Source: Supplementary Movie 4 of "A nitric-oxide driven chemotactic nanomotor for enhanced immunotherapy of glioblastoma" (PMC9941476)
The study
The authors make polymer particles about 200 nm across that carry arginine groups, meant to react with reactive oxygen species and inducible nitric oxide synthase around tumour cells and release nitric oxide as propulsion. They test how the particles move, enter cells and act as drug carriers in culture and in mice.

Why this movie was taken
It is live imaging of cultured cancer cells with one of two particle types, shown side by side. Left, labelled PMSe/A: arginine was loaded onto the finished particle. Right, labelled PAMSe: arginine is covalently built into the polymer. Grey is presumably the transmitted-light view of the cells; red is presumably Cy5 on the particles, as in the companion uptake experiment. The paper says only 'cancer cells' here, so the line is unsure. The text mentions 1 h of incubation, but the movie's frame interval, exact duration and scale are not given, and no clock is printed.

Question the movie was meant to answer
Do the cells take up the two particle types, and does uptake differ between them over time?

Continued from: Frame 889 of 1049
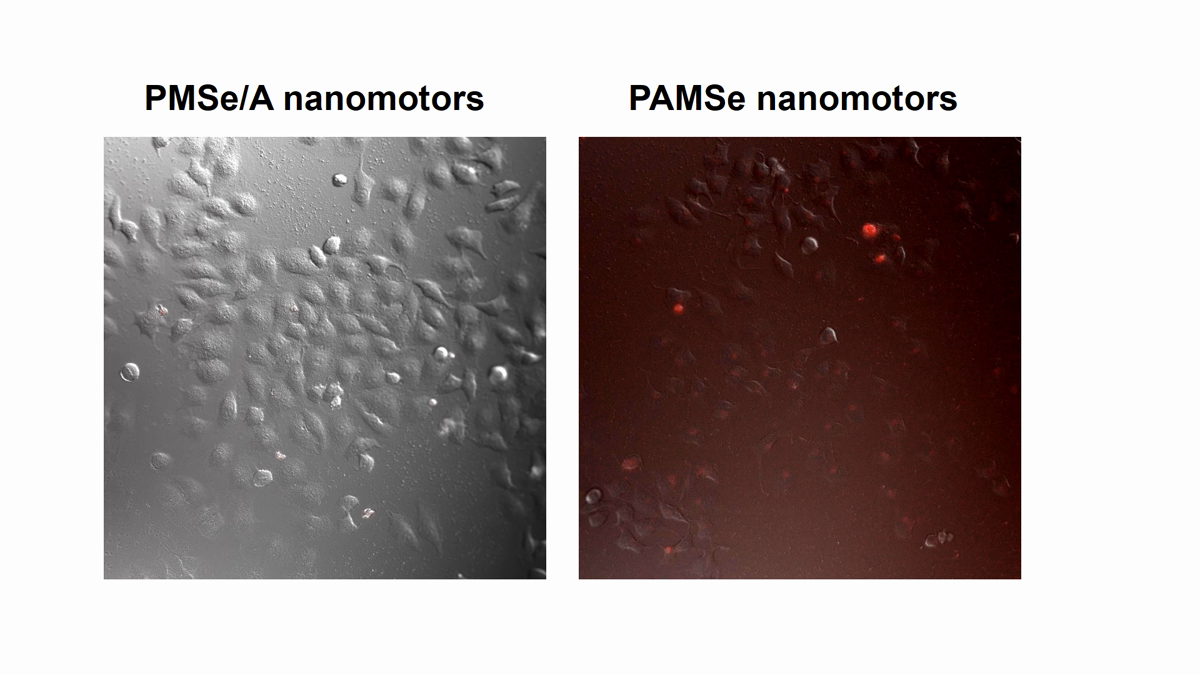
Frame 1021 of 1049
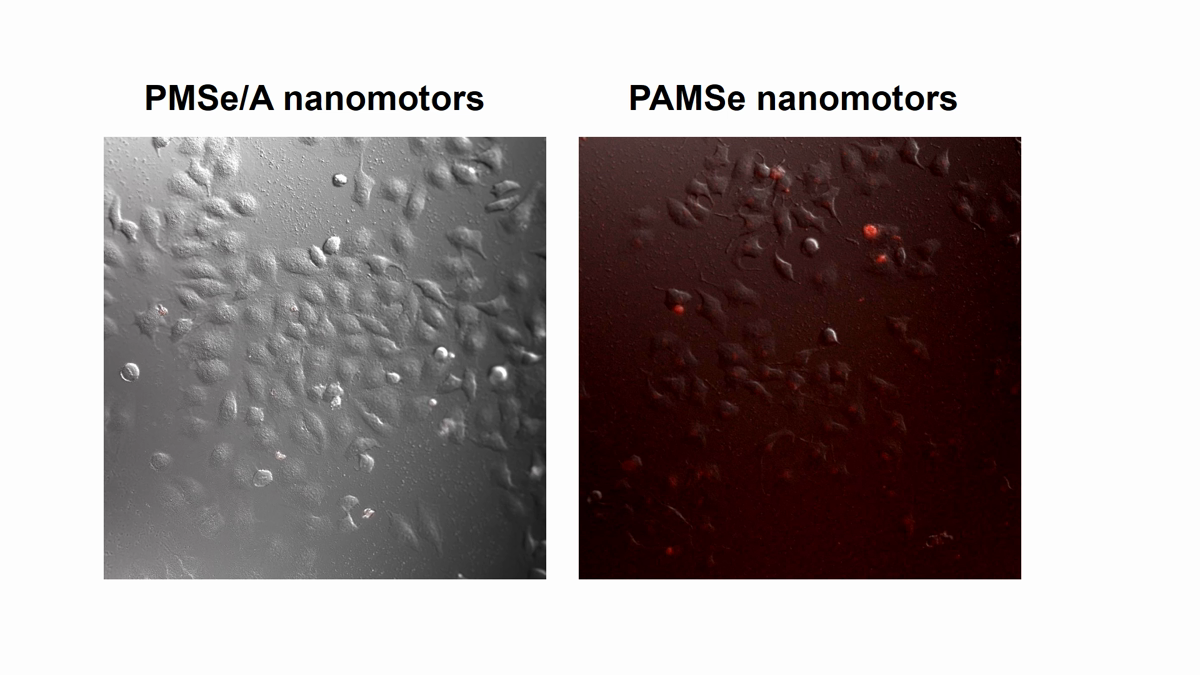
The dying, ballooned PAMSe cell in the upper group now takes up particles. Its Cy5 climbs steadily from near background at frame 889 to about tenfold by frame 985, then levels off, while haze and other labelled bodies hold or fall slightly. Detection or focus cannot explain a rise confined to one body that was sharp and unlabelled before. Its clear bubble fades over the same period, so membrane failure probably let particles in or exposed binding sites, as in secondary necrosis. This is the clearest new labelling in the movie, and it is passive loading of a cell corpse, not endocytosis.

The central cells meanwhile sharpen in place, and most upper and central spread cells keep one compact patch within an intact outline, usually beside the nucleus. Those patches do not visibly enlarge, so further uptake by living cells is not evident. Endosomes or lysosomes would look like this, with surface clumps not excluded.

Lower cells then lose their outlines as light drops. Their Cy5 patches look dim overall but keep or slightly gain contrast against nearby ground, so particles are not being lost.

The PMSe/A panel is unchanged.

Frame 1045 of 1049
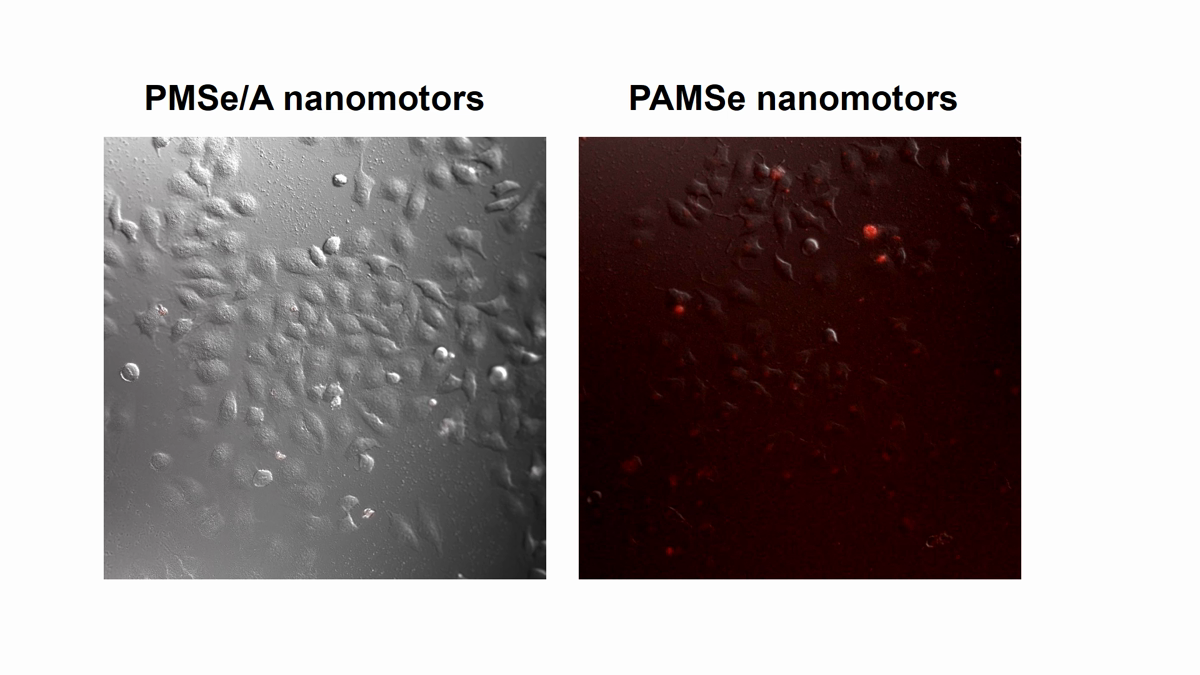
The PAMSe cells keep their particle label to the end of the sequence, with no visible new uptake. As transmitted light falls gradually, the central and lower cells lose their outlines, but their compact Cy5 patches stay in place and stand out a little better from the darkening ground. This label is therefore separable from both cell relief and haze. The upper cells stay outlined, and most still hold a small patch near the nucleus; the ballooned body among them keeps its new Cy5. Smooth rounded cells remain unlabelled. Stable juxtanuclear patches suit particles held in endosomes or lysosomes, but aggregates stuck to the surface are not excluded.

The PMSe/A panel is unchanged. Overall, the movie shows Cy5 on most attached PAMSe cells in all parts of the field, and with PMSe/A mainly on damaged-looking bodies and one island granule. Stages of similar dimness in the two runs also differ this way, so PAMSe association is greater, perhaps because covalently held arginine is retained. A fair measure of uptake is still prevented by unequal light, drifting focus and stepwise detection, and nothing here tests nitric oxide propulsion.

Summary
Cultured cancer cells meet arginine-bearing particles that can bind the membrane and, in other cells, pass into endosomes. Arginine should also fuel nitric oxide release, but nothing here reports nitric oxide or propulsion.

The two runs play one after the other: PMSe/A changes until about frame 525 and is then held; PAMSe is held until about frame 527 and then runs.

With PMSe/A, Cy5 rose on a few damaged-looking bodies (frames 35–105), a labelled fragment arrived beside the paired cell by frame 23, and one granule in an island cell became faintly labelled. No other spread cell showed clear uptake. A few cells retracted: a gap opened at the island margin by frame 289 and widened, and one cell beside labelled debris became star-shaped by frame 460.

With PAMSe, weak patches over many cells were unmasked at about frame 664. By frames 690–750 most spread cells, upper ones included, showed one compact patch beside the nucleus, which persisted to frame 1045. Most of the apparent increase came in steps shared with debris and haze.

Attached cells in both cultures faded and returned in place, through light and focus, not detachment.

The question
The movie answers this partly. PAMSe particles associate with most attached cells, and their stable juxtanuclear patches favour uptake into endosomes or lysosomes, although surface aggregates are not excluded. At similar dimness and progress through each run, PMSe/A had about eight labelled sites (frames 135–189) and PAMSe nearly ninety (frames 669–711). This favours greater PAMSe association.

The true ratio and rate cannot be read. Detection changes in steps, PMSe/A focus drifted above the cells, and its final bright image could hide patches: PAMSe patches were also invisible under similar light (frames 645–655). No clock or matched Cy5 scale is given.

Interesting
One dying PAMSe cell was followed from blebbing (to frame 835), through ballooning (865–889), to about a tenfold Cy5 rise (889–985), while other labels held steady. Corpses probably load passively once their membrane fails and could inflate whole-well uptake measurements. I am confident of the sequence, less so of the death pathway. Annexin V and a membrane-impermeant dye, with free Cy5 as a control, would test it.

Label varies between attached PAMSe cells: many in the lower cluster carry little, whereas central and upper cells mostly carry patches (frames 703–985). Binding, endocytic activity or inducible nitric oxide synthase level could differ. I am moderately sure, because light is uneven. Confocal stacks with endosome and synthase markers, plus surface-Cy5 quenching, would test it.

Smooth rounded PAMSe cells stay largely unlabelled (frames 703 and 985). They may be mitotic; some cell types reduce endocytosis in mitosis. Confidence is low: they are few and their stage is unknown. A live DNA stain with Cy5 would test it.

